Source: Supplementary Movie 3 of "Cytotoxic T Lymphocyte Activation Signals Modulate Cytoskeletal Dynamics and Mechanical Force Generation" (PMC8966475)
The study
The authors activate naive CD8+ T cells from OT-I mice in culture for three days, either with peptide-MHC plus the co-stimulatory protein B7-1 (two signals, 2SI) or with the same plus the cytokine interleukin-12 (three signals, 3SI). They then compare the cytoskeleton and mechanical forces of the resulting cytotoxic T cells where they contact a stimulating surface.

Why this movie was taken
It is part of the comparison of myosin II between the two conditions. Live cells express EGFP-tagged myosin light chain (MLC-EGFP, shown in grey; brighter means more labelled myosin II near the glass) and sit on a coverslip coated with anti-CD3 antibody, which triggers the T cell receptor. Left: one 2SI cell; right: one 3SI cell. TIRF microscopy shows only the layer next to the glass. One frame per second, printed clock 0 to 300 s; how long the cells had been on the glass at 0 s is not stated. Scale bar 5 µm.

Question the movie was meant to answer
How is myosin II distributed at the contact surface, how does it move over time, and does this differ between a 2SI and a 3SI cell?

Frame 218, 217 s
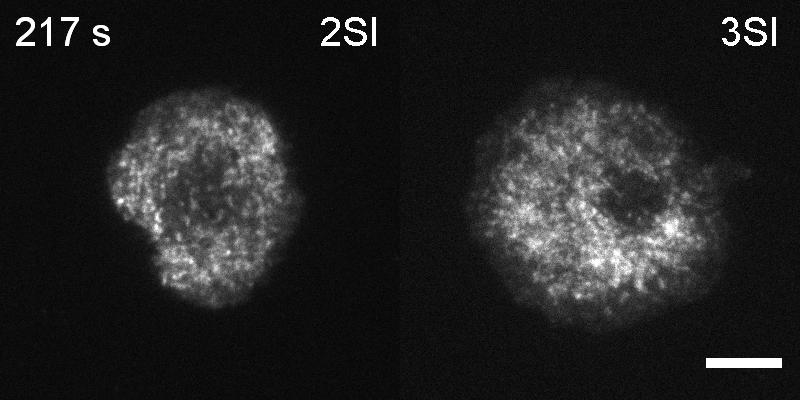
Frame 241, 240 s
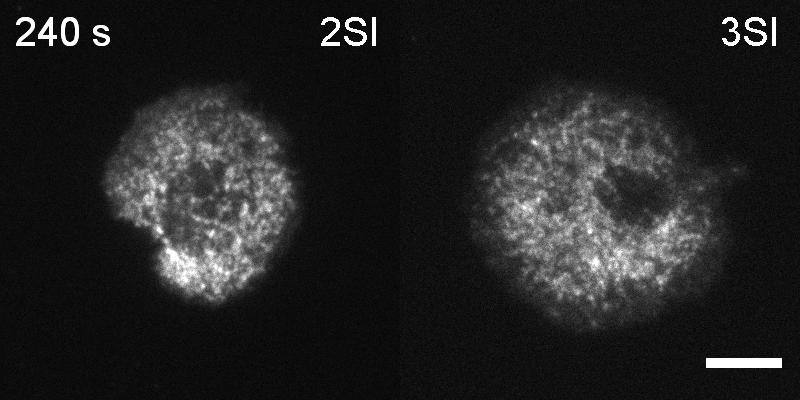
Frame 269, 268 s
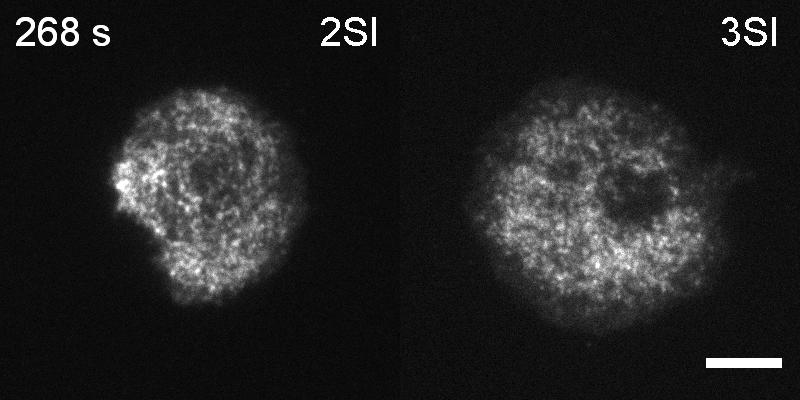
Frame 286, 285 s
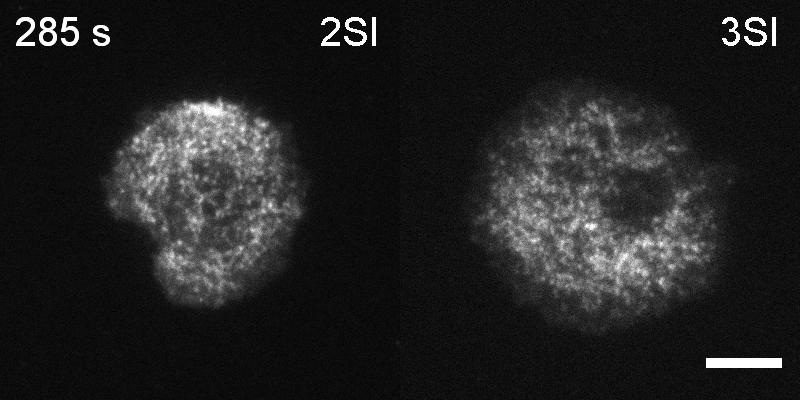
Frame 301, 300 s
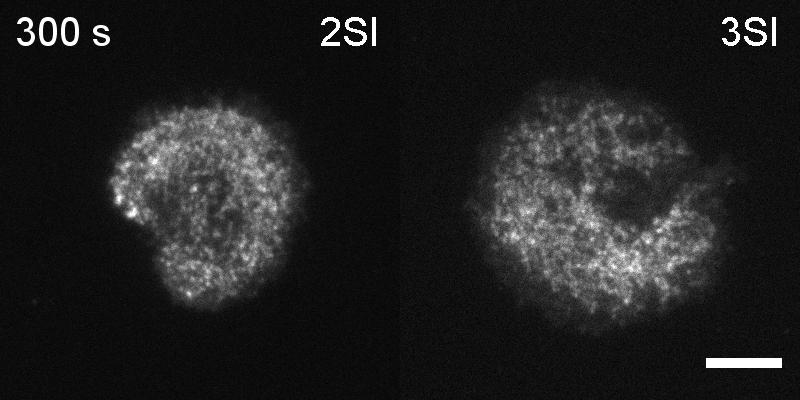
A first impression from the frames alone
Myosin caps appear in order around the rim, faster than the measured filament drift. Seen: the main accumulation is on the lower lip at about 249-254 s, the upper lip at about 265-268 s and the upper margin at about 282-285 s, always in one rotational direction. I estimate 13-14 µm in a little over 30 s, roughly 0.4 µm/s. The notes measured movement around the ring at only about 10-15 nm/s. Inference: filaments cannot travel that far, so an assembly signal may propagate (an excitable RhoA-type wave or a tension relay), or independent sites may fire in sequence by chance. Cortical RhoA-actomyosin waves are known in other cells; I do not know of a description in this T cell setting. The direction is not constant: the lower-to-opposite-flank shift at 74-96 s runs the other way, and the upper lip reloads at 300 s.

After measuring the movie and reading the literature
Myosin caps flare in turn, without visible wave
In one killer T cell on stimulating glass, patches of the motor myosin II brighten for about 20 seconds at one place on the edge after another, often as the edge there pulls back; three flares that looked like a wave running round the rim are separated by a stretch that hardly brightens, and chance could give their order.

A T cell on stimulating glass pulls with myosin II. In this one 2SI cell myosin gathers at the rim in caps; ten measured ones lasted 16-27 s at half height. The reader proposed that three caps at 249-285 s are one signal running round the edge. The cause cannot be tested here: there is no RhoA sensor, membrane marker or second such cell.

The order is real. Lower lip, upper lip and upper margin peak at about 250, 265 and 282 s, and in the same order when the measured region is fixed on the glass. Myosin speckles there move inward at 18-39 nm/s and sideways at 0-23 nm/s, far below the apparent 0.55 µm/s. So the caps are not carried round; local gain and loss is the likely account.

A travelling signal is not shown. Between upper lip and upper margin, one sector stays within one standard deviation of its median as the cap should pass, where an added cap of real size would be obvious. The round before ran in another order. Ten events follow one another no more closely or one-sidedly than shuffled ones (p=0.44 and 1.0), and chance gives such a three-site run 16% of the time. The ridge search is within chance (p=0.17, 0.53), although only strong waves would have stood out.

Some measurements point the other way. The best ridge has the proposed direction. Very faint maxima across the gap fall mostly in order, and 1-2 µm inside the edge the gap brightens late. The notch crossing may be continuous. I leave a travelling signal 15%.

A new check suggests what the caps do. Myosin is high where the edge has been pulling back 5-10 s earlier (r=-0.55, chance limit 0.31). That fits local contraction, though the edge was drawn from the myosin image and height above the glass is uncontrolled.

An earlier cap that seemed to travel at 165-205 s mostly breaks into two patches on retesting.

The 3SI cell beside it lacks rim caps, but one cell each says nothing about IL-12. In the text and both MLC figures I examined, the paper reports flow speed and inward direction only. Rho-myosin pulses in U2OS cells and B-cell myosin pulses are known. What is left is a modest new setting. The deciding test is a RhoA sensor with MLC and a membrane marker in many 2SI cells.

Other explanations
1. A signal travelling round the rim in this window (RhoA or other): about 15%. For: 3 of 3 caps in order, best ridge direction, faint ordered maxima. Against: gap at s=33.5, different order in the other round, both nulls. A signal that myosin does not show cannot be excluded.

2. Tension relay or limited shared pool: about 11%. For: upper lip falls 116 to 53 as upper margin rises 72 to 119 over 265-285 s; the rim mean varies only 4% over 100-300 s, as a shared pool would predict. Against: two opposite caps are bright together at about 147-153 s; constant mean is also expected from several independent caps.

3. Distance to glass or a moving edge changing brightness: about 6% as main cause. For: caps correlate with retraction and there is no membrane channel. Against: a fixed region keeps the caps and order, which removes the moving-band part but not height.

4. Sideways filament drift: about 1%. Tangential 0-23 nm/s; the shift control tests pure translation only, so a mixed moving and static population could be underestimated.

5. Repeated frames, bleaching, saturation: not the source of the order (rim mean falls only about 10% over 245-300 s).

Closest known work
Nearest opened: PMC7710677 (passages). U2OS cells make local Rho pulses followed by myosin recruitment, and recurring moving spots or wave fragments when active GEF-H1 is raised. Same: local cortical myosin pulses. Differs: tumour cells, Rho sensor, perturbations.

PMC6599028 (passages): myosin II-GFP pulses with contraction at the B-cell synapse, about 170 s between contractions. Same: pulsatile synaptic myosin. Differs: whole-cell pulses on soft gel.

PMC12936205 (passages): outward actin waves in primary CD8+ T-cell synapses; actin flow about 40-50 nm/s. Differs: actin, radial.

PMC7380942 (passages): RhoA/Rac1 waves in migrating cells.

Abstracts only: PMC5762918 (fast cortical waves in immune cells); PMC2581916 (periodic contractions in late fibroblast spreading).

Memory lead, not found in a check: lateral membrane waves in several cells including T cells (Döbereiner 2006).

Left as new: asynchronous local rim myosin caps, with edge retraction, in one CTL synapse.

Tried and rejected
My first submission said by eye that retraction was not linked to caps; measurement reversed this. Cap life of 20-40 s, corrected to 16-27 s. First synthetic gap control was uninformative, replaced by one on the real window. Angle kymograph replaced by arc length at the notch. Direction of spectral power: 39% one way, null 34-66%. The 165-205 s travelling cap was downgraded. The reader's reverse shift at 74-96 s is a broad patch over 75-123 s with weak slope (r=0.29). Reload at the upper lip is supported: s=40 rises 68 to 108 by 300 s.

